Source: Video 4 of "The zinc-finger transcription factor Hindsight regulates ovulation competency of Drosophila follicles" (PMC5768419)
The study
The authors ask what Hnt does in the somatic follicle cells that surround the oocyte in mature (stage-14) egg chambers. They deplete it by RNAi with late follicle-cell Gal4 drivers and test egg laying, follicle rupture and signalling in isolated egg chambers.

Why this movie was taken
It is the control (FC2 > GCaMP5G, no hnt RNAi) for matching movies of two hnt RNAi lines. Several egg chambers isolated from ovaries lie in one imaging chamber. The FC2 Gal4 driver (47A04) expresses the calcium sensor GCaMP5G in stage-14 follicle cells; it is brighter when calcium rises. Single grey-scale panel, Zeiss Axio Zoom microscope. Octopamine was added after frame five, to a final 20 µM. The methods give 0.2 frames per second; the printed clock, apparently min:s, runs from 00:00 to 37:25, so the exact interval between movie frames is unsure. No scale bar; the ends of the egg chambers are not labelled.

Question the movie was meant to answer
Does the GCaMP5G signal in follicle cells of control egg chambers change after octopamine is added, and if so when and where?

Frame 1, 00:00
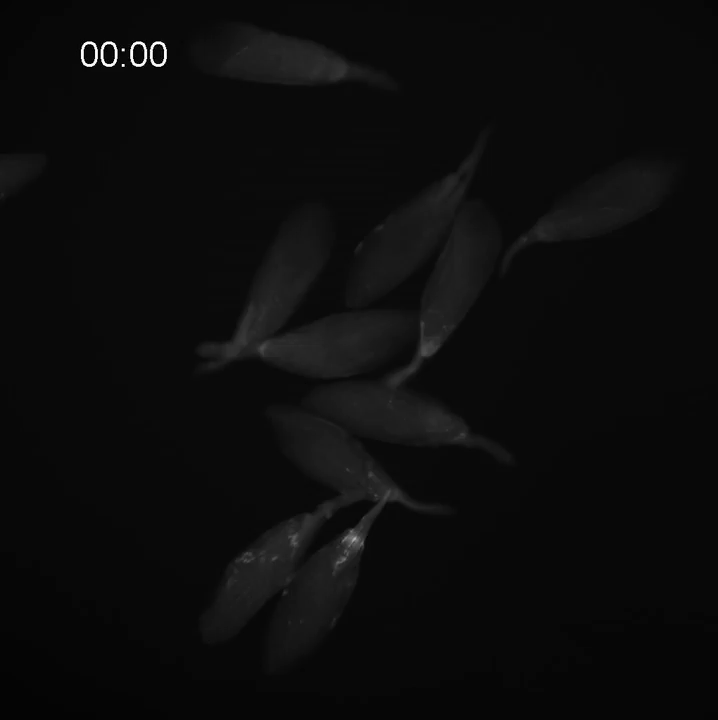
Each body is a mature Drosophila egg chamber: one large oocyte in its eggshell, wrapped in a single layer of somatic follicle cells. The narrow extension at one end is probably the dorsal appendages with their covering cells, which would make that end anterior and the opposite end posterior. In the fly, as other work shows, octopamine from ovary-innervating neurons binds the receptor Oamb on mature follicle cells and raises their calcium. This helps activate Mmp2, which lets the posterior follicle layer break so that the egg can leave. Here octopamine added to the bath replaces the neural signal, and GCaMP5G reports whether follicle cells with normal Hnt answer it.

Before the hormone, calcium appears to be at a low resting level in most follicle cells, since GCaMP5G is dim and fairly even over ten whole chambers and one cut off by the field edge. Scattered cells are brighter, most obviously near the appendage base of two neighbouring chambers and along the side of one of them. These cells may have been damaged during isolation, be signalling spontaneously or carry more sensor; one frame cannot separate these. The follicle layers show no obvious rupture, so this is the baseline for judging the response.

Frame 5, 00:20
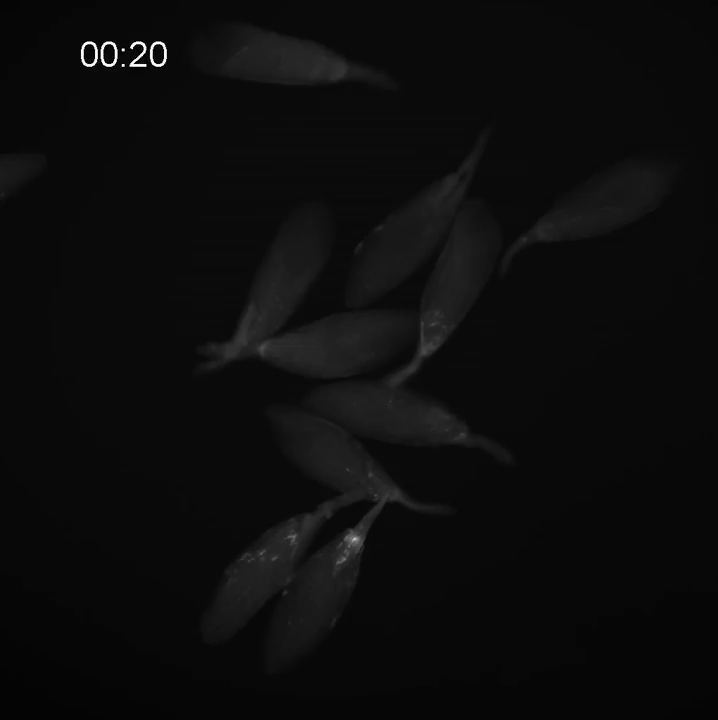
Some follicle cells are changing their calcium before any octopamine is present. This is the fifth frame and the clock advances 5 s per frame, matching the stated rate, so the hormone is added only after this point.

The clearest case is one chamber where GCaMP5G starts bright at the appendage base. Over 20 s the signal there weakens while speckles appear in follicle cells farther along the body, covering roughly a fifth of its length. This looks like a local calcium wave passing from cell to cell, probably through gap junctions or a released signal such as ATP, perhaps triggered by damage during isolation.

In the two chambers with the most bright cells, the pattern also shifts: a ring-like group breaks into separate spots. Changes this fast argue against uneven sensor amount as the only cause, though they do not separate damage from spontaneous signalling. Most follicle cells stay dim and no layer has visibly ruptured, so a hormone response must exceed this patchy local activity.

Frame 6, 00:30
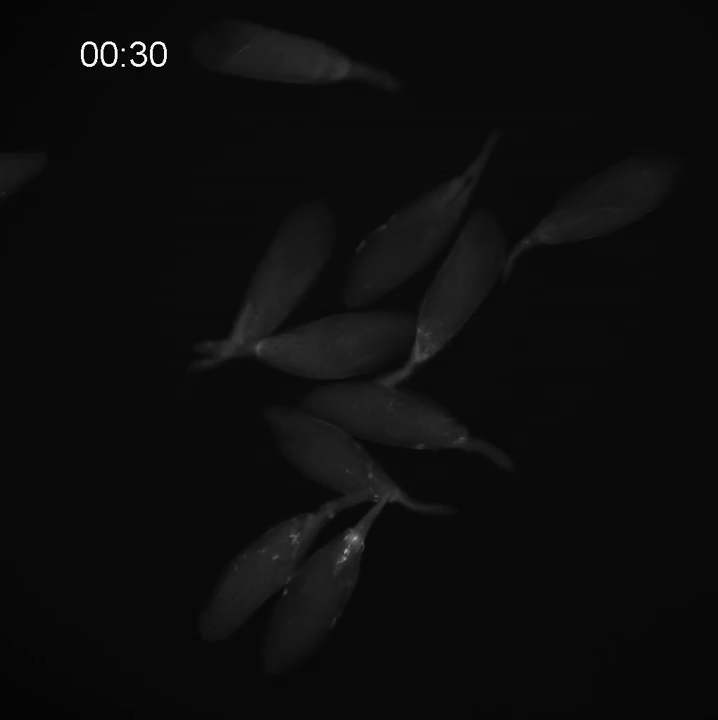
Follicle cells have not yet mounted a general calcium response, although octopamine should have entered the bath within the last 10 s. Several chambers have shifted slightly, as if pushed by added fluid, but GCaMP5G stays dim over most of each follicle layer, including the presumed posterior ends. The hormone probably still has to mix and reach Oamb receptors, and calcium release downstream of them takes further time.

The earlier local activity continues on its own course. In the chamber with the suspected wave, the speckles along the body have faded and none appear farther on, so the signal died out near the appendage base instead of crossing the follicle; this weakens the idea of a self-sustaining wave. A neighbouring chamber has a new bright spot along its side, and one of the two most active chambers has lost some of its spots. Such scattered changes match the pre-hormone flicker and cannot be credited to octopamine. No layer has visibly ruptured.

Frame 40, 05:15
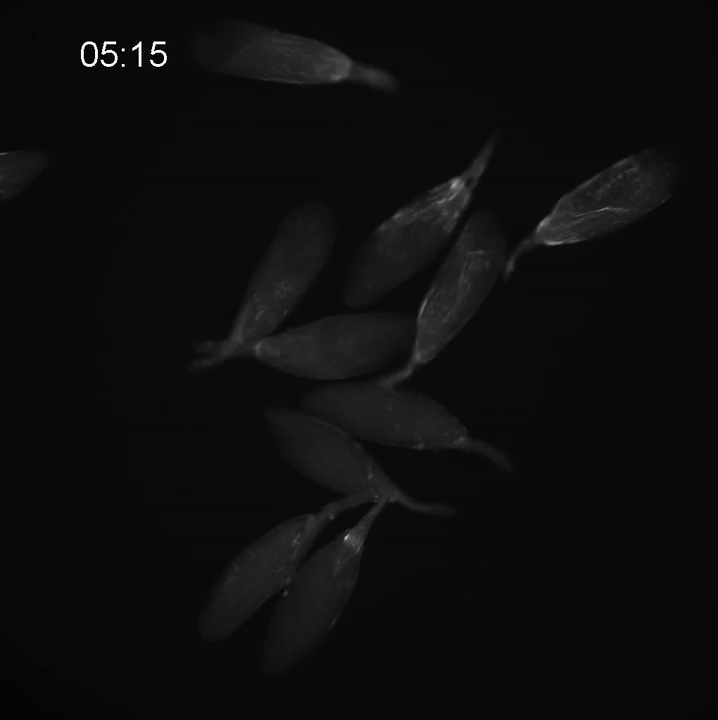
Octopamine now appears to be raising calcium across whole sheets of follicle cells, in some chambers but not yet others. For about four minutes only local activity continued: the suspected-wave chamber flared again at its appendage base, peaking near 02:50 and fading by 04:25, so its signal had not died out as I suggested but recurs. Between 04:25 and 05:15, GCaMP5G brightened in several separate chambers at once, far beyond that flicker.

The signal covers much of the body in three chambers but stops about halfway in a fourth, leaving its presumed posterior half dim; this hints at an anterior start. Its streaks may be stretched cells or folds in the layer.

Responders lie together on one side of the group, while most others stay dim, so octopamine is probably still diffusing across the bath, though differing maturity could also explain this. Oamb-triggered calcium release is the likely cause. No layer has visibly ruptured.

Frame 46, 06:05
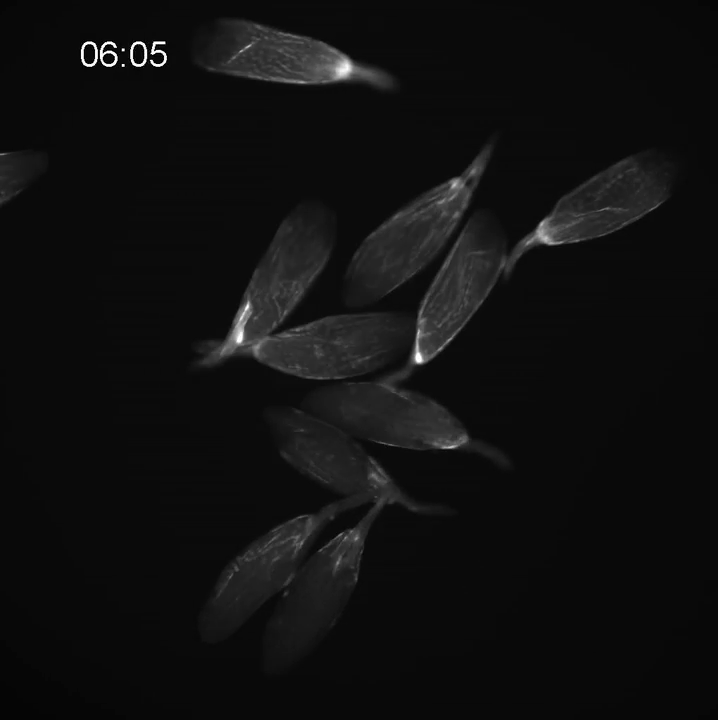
Follicle cells in nearly every chamber now answer octopamine, which makes this a shared response rather than a quirk of a few follicles. The top chamber brightens strongly by 05:30, the central chambers follow, and the lower group is only beginning by 05:55-06:05. This order fits hormone spreading across the bath, though differing maturity remains possible.

In the half-lit chamber calcium crosses the layer as a brief wave. Raised GCaMP5G moves from the front half at 05:15 through arcs farther back at 05:20 to near the presumed posterior by 05:30, while cells in the anterior and middle body already fall; most of its length then brightens again by 06:05. If the chamber is about half a millimetre long, this is roughly 10 µm/s, much faster than wing-disc calcium waves of under 1 µm/s (PMC4980486). An anterior start is not universal: in the lower chambers the signal rises first near the appendage base, but the horizontal central chamber first lights up in mid-body patches. Calcium thus spreads from cell to cell in some layers and rises in separate groups in others.

Early responders stay raised for tens of seconds, probably through continued store release or calcium entry. The appendage base is often brightest, and no layer has visibly ruptured.

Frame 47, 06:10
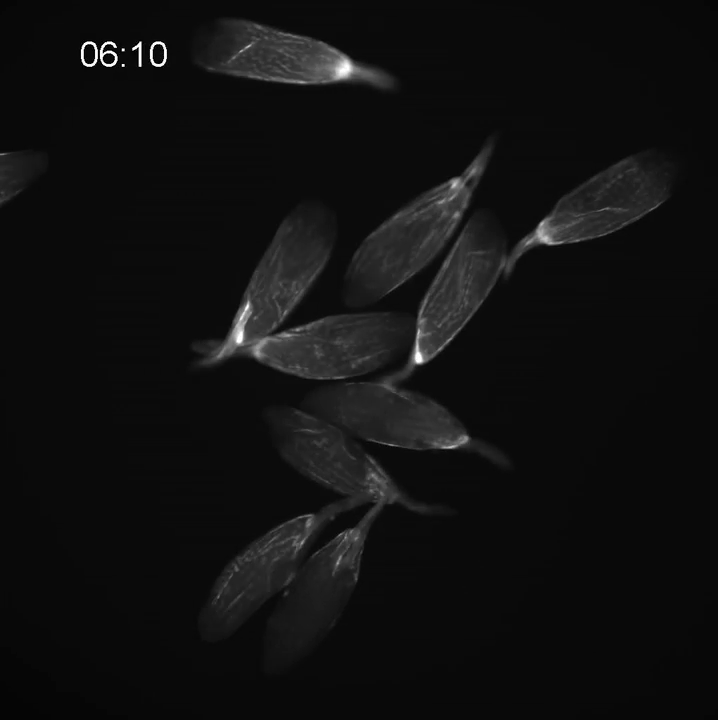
Calcium is now rising through the follicle layer of one late-responding lower chamber, the one whose appendages meet those of two others. At 06:05 its GCaMP5G was raised mainly near the appendage base, with a few streaks along one side and toward the far end. One frame later, about 8 s, streaks fill much of the body between them. Mature egg chambers are roughly half a millimetre long, so a single front would have to cross the body at tens of micrometres per second, several times faster than the wave in the half-lit chamber. More probably, follicle cells in several places reach their response threshold almost together, which supports the idea of groups that merge.

The lower-left chamber also gains streaks farther back. The chamber beside the horizontal central one, whose body looks smooth, climbs at its base, while the lowest chamber barely changes, so each follicle follows its own timing within the shared bath. Early responders hold their calcium. The presumed posterior tips remain dim, perhaps partly because they curve out of focus, and no layer has visibly ruptured.

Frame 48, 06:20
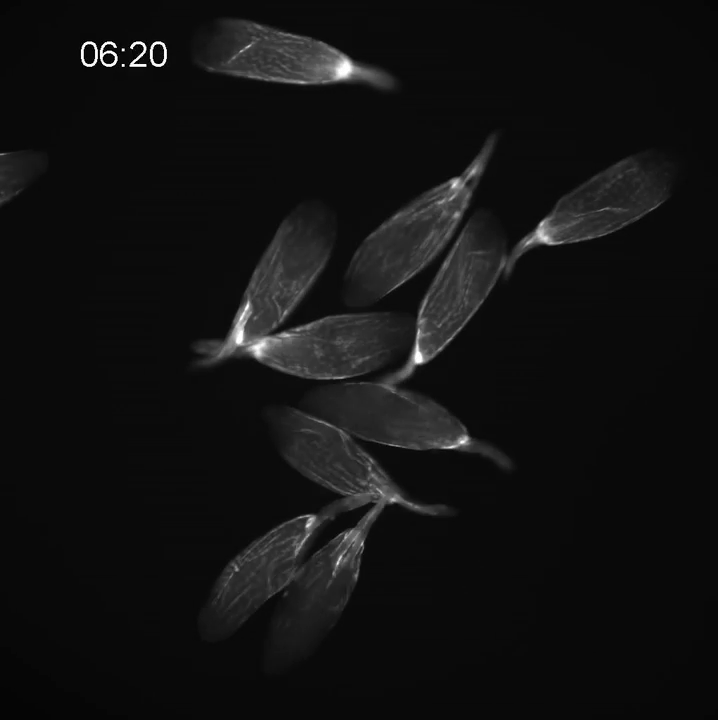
Calcium is now rising in the follicle cells at the appendage end of the late responders, including those covering the appendages themselves. In 10 s, GCaMP5G brightens along the stalks of several lower chambers. In the chamber where the appendages meet, the compact group of bright cells at the base gives way to long streaks running back along the body. The horizontal central chamber, which first lit in mid-body patches, now also brightens strongly at its base, so its groups of responding cells are joining up.

The lowest chamber, the slowest so far, is beginning to answer: streaks and arcs appear behind its base and reach about mid-body, leaving the presumed posterior dim. The smooth-bodied chamber is already about a third of the way up its rise, more in its front half than behind, without sharp streaks. Anterior cells in these late follicles probably reach threshold first, perhaps through more receptor or better exposure to hormone. The top and right-hand chambers stay raised, consistent with sustained calcium. No layer has visibly ruptured.

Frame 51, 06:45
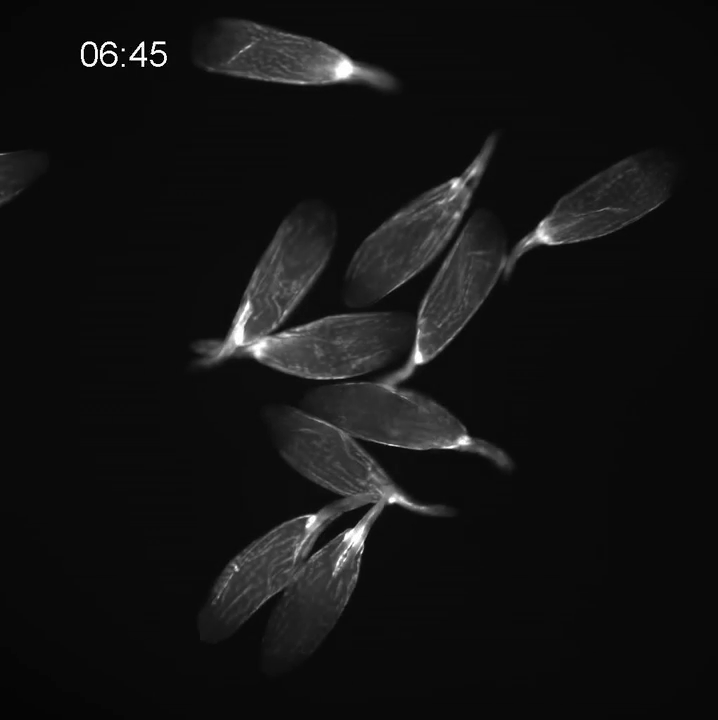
A calcium wave crosses the follicle layer of the lowest chamber. At 06:20 only its front half was raised; by 06:30 GCaMP5G arcs lie near its presumed posterior end, by 06:35 spots and arcs fringe that end, and by 06:45 the signal farther back is fading. If the chamber is about half a millimetre long, the front moves at roughly 15-25 µm/s, far faster than stress-induced calcium waves in wing discs, which run below 1 µm/s (PMC4980486). A signal relayed through gap junctions is plausible, since in younger egg chambers the innexin Inx2 controls a calcium flux across follicle cells (PMC5256874), but this movie does not test it. The cells around the appendage base do not fade with the wave: they keep brightening and are among the brightest in the group by 06:45.

The smooth-bodied chamber is also rising throughout, to about 60% of its eventual rise, even though its cells show few sharp streaks. The chamber where the appendages meet develops a compact bright patch at its base while the streaks along its body persist.

Elsewhere calcium is held near its raised level. The presumed posterior ends remain dim, and no layer has visibly ruptured.

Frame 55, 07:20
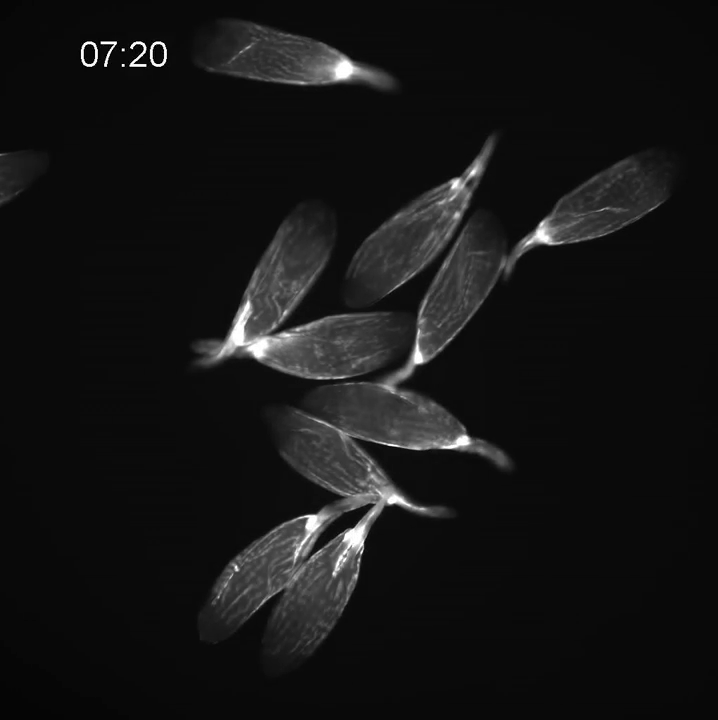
Calcium is now near its first peak in most follicle layers. The lowest chamber completes a sustained rise after its passing wave: at 06:45 GCaMP5G was strong mainly around its base, by about 07:00 short streaks had appeared along much of the body, and by 07:20 they were sharper and reached close to the presumed posterior end. This second rise has no clear moving front; it grows at about the same time over most of the body, as if scattered follicle cells each build up calcium, perhaps from store release and then entry.

The smooth-bodied chamber has risen just as much. Its signal is close to three times its resting level, in the same range as its neighbours, but is spread evenly with few streaks, so its follicle cells respond strongly; the layer may simply be smoother, or lie slightly out of focus. The top chamber peaked earlier, near 06:35, and its body is already falling. No layer has visibly ruptured.

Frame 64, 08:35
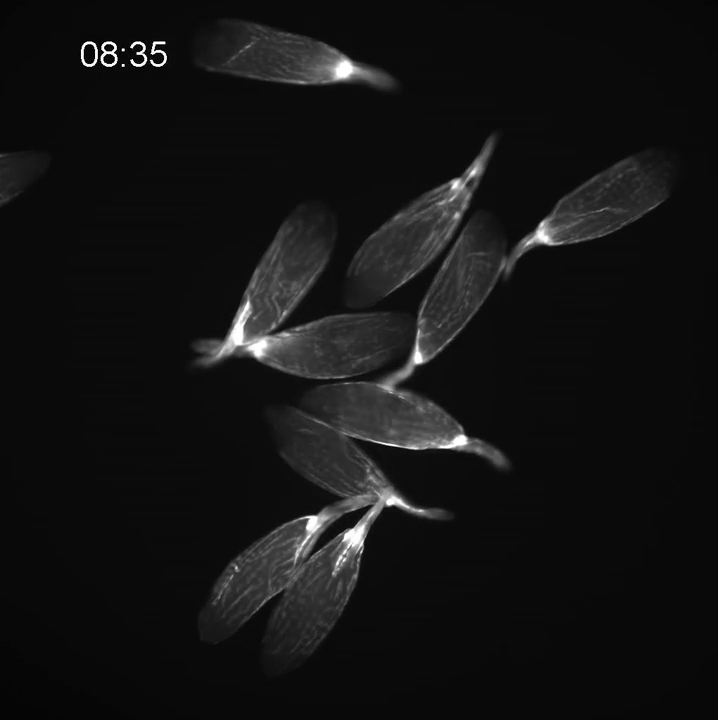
Calcium falls together in the body follicle cells of most chambers after the first peak. GCaMP5G drops along whole bodies between about 07:30 and 08:35, most in the horizontal central chamber and the chamber where the appendages meet, which lose roughly half of their rise, and less in the others. The appendage bases stay bright. Pumps returning calcium to stores or out of the cell are probably outpacing release and entry, perhaps as Oamb signalling or the stores weaken for a time. Bleaching would be much slower than this, and the fall differs between chambers lit alike.

The smooth-bodied chamber peaks latest, near 07:50, and has hardly fallen by 08:35, so its follicle cells follow a different time course from their neighbours. The streaks of the two lowest chambers stay sharp although their overall signal has dropped. No layer has visibly ruptured, so the calcium rise precedes any visible rupture by minutes at least.

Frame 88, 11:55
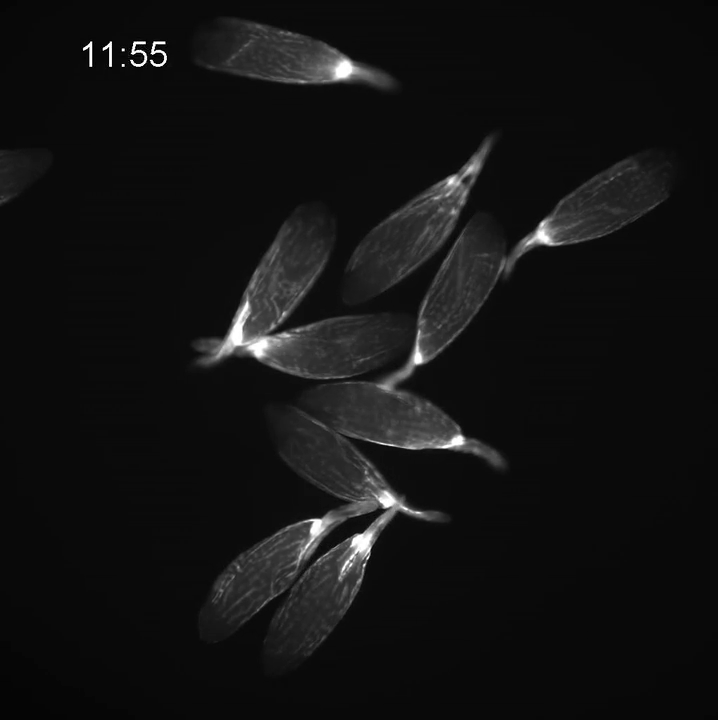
Follicle-cell calcium oscillates slowly rather than holding a flat plateau. From a shared low at about 08:40-09:10, GCaMP5G rises again along whole bodies in most chambers, stays up from about 09:15 to 11:00, and then falls abruptly near 11:20-11:30 and is low again by 11:55. The suspected-wave chamber recovers nearly its full first rise, the others less. Repeated store release with refilling could produce this, but isolated chambers falling almost together also suggests a common start or a shared signal in the bath. The top chamber, the upper central one and the smooth-bodied one show little of the later fall, so a change in illumination does not explain it.

The smooth-bodied chamber declines slowly from its high, diffuse level. The appendage bases remain bright throughout.

Between 11:20 and 11:55 the lower chambers shift where their appendages meet, and the upper central chamber turns slightly, at about the time calcium falls. A change of tension in the follicle layers could link the two, but drift or contact could also move the chambers. The follicle layers still surround the eggs, with no visible rupture.

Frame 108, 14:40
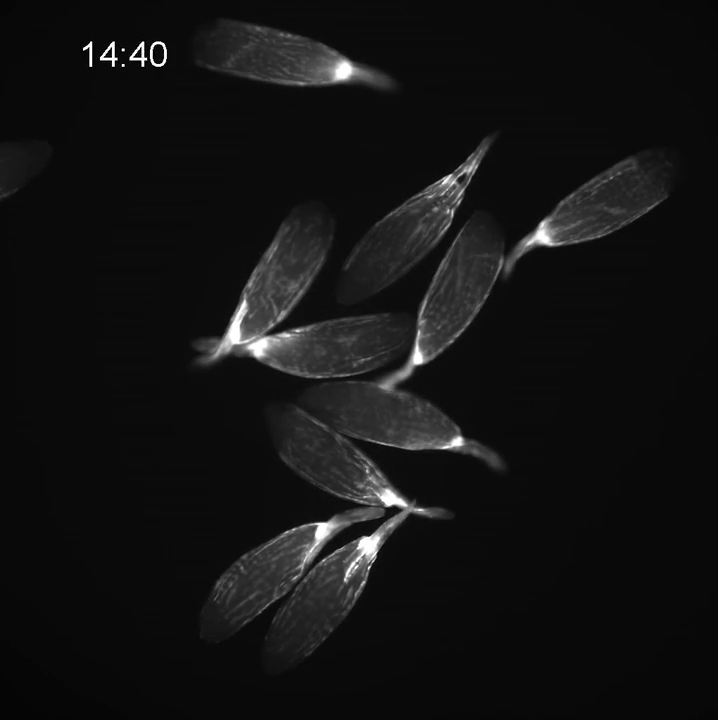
Follicle cells in most chambers raise their calcium a third time. GCaMP5G is lowest at about 12:20-12:50 and recovers by 13:15-15:00 along the bodies of the right-hand, suspected-wave, upper-left, horizontal central, lower-left and middle lower chambers. In the chamber where the appendages meet, speckles and streaks strengthen behind the base, with a faint arc farther back. Highs near 07:20, 10:15 and 13:30-15:00 make a slow rhythm of roughly three to four minutes whose swings shrink each time. Renewed store release or calcium entry under continuing Oamb signalling would explain it; bleaching or steady desensitisation cannot make signal return.

The smooth-bodied and upper central chambers only decline, and the top chamber stays level, so the rhythm is common but not universal.

The upper central chamber gradually looks narrower toward its appendage end, and the lower chambers' appendages pull partly apart. Follicle-layer contraction is possible, but rolling or drift would look similar. All the eggs remain enclosed, with no visible rupture.

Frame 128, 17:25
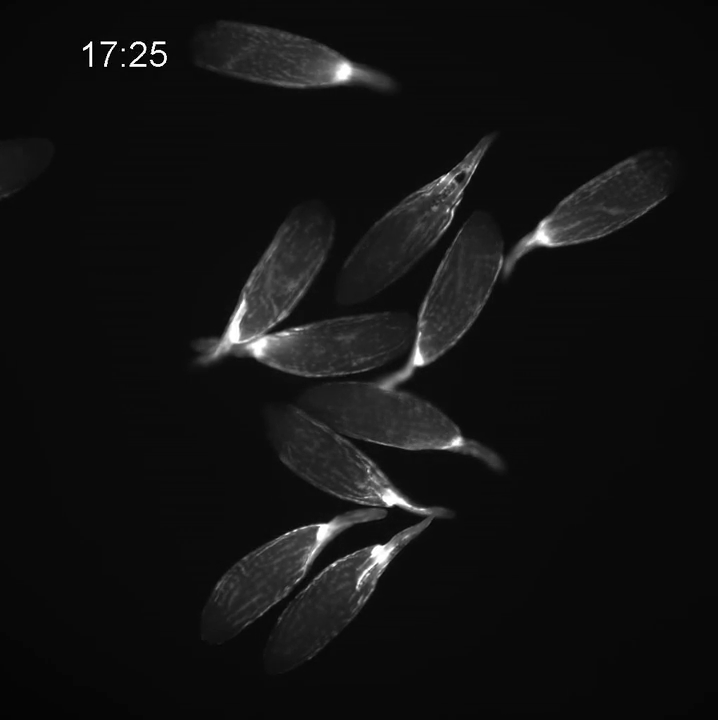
Follicle cells in most chambers now lower their calcium smoothly, with no further shared rise, while the upper central chamber becomes polarised along its length. Its GCaMP5G streaks thin out over the presumed posterior half, leaving that region smooth and almost back to its pre-hormone level, while bright strands remain toward the appendages, where the side of the layer looks wavier and a dark gap widens. Calcium may be falling in the posterior cells, or the layer may be shifting or bunching forward. Work on follicle rupture shows that the posterior layer breaks first and slides toward the appendages (PMC4608792), so this could be an early stage, but no free edge or bare eggshell is clear, and rolling could contribute.

The lowest chamber swings gradually at its appendage end, its appendages sliding toward the tip of a neighbour's without obvious lengthening. It moves largely as a unit, so drift or contact explains this at least as well as contraction. The smooth-bodied chamber loses calcium signal steadily along its whole body, from a peak as high as its neighbours'.

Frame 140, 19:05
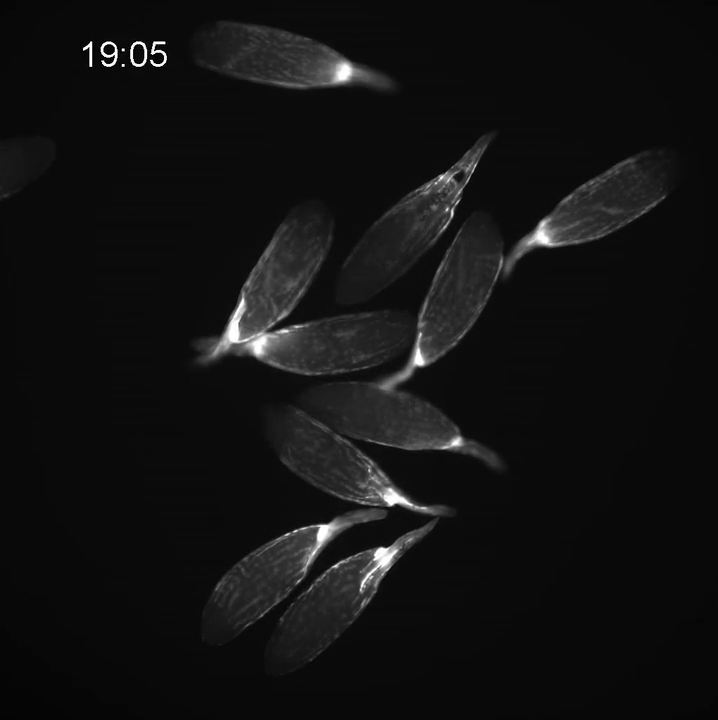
Follicle cells hold their calcium close to steady over these 100 s, with only a slight further decline: GCaMP5G stays bright at the appendage bases, with little change in the streaks along most bodies. Calcium release and entry are therefore probably close to balanced by removal, and no new whole-layer rise occurs.

The upper central chamber keeps its difference between a dim presumed posterior and bright, wavy strands toward the appendages, but the boundary does not visibly advance. A layer already sliding off the egg might be expected to move further in this time, so my suggestion of early rupture gains no support; a paused or very slow process, or a local fall in calcium, remains possible. No free edge or bare eggshell is clear.

The lowest chamber's appendages drift slightly farther, again without obvious shortening of its follicle layer. The smooth-bodied chamber keeps a bright base and an evenly lit, slowly fading body.

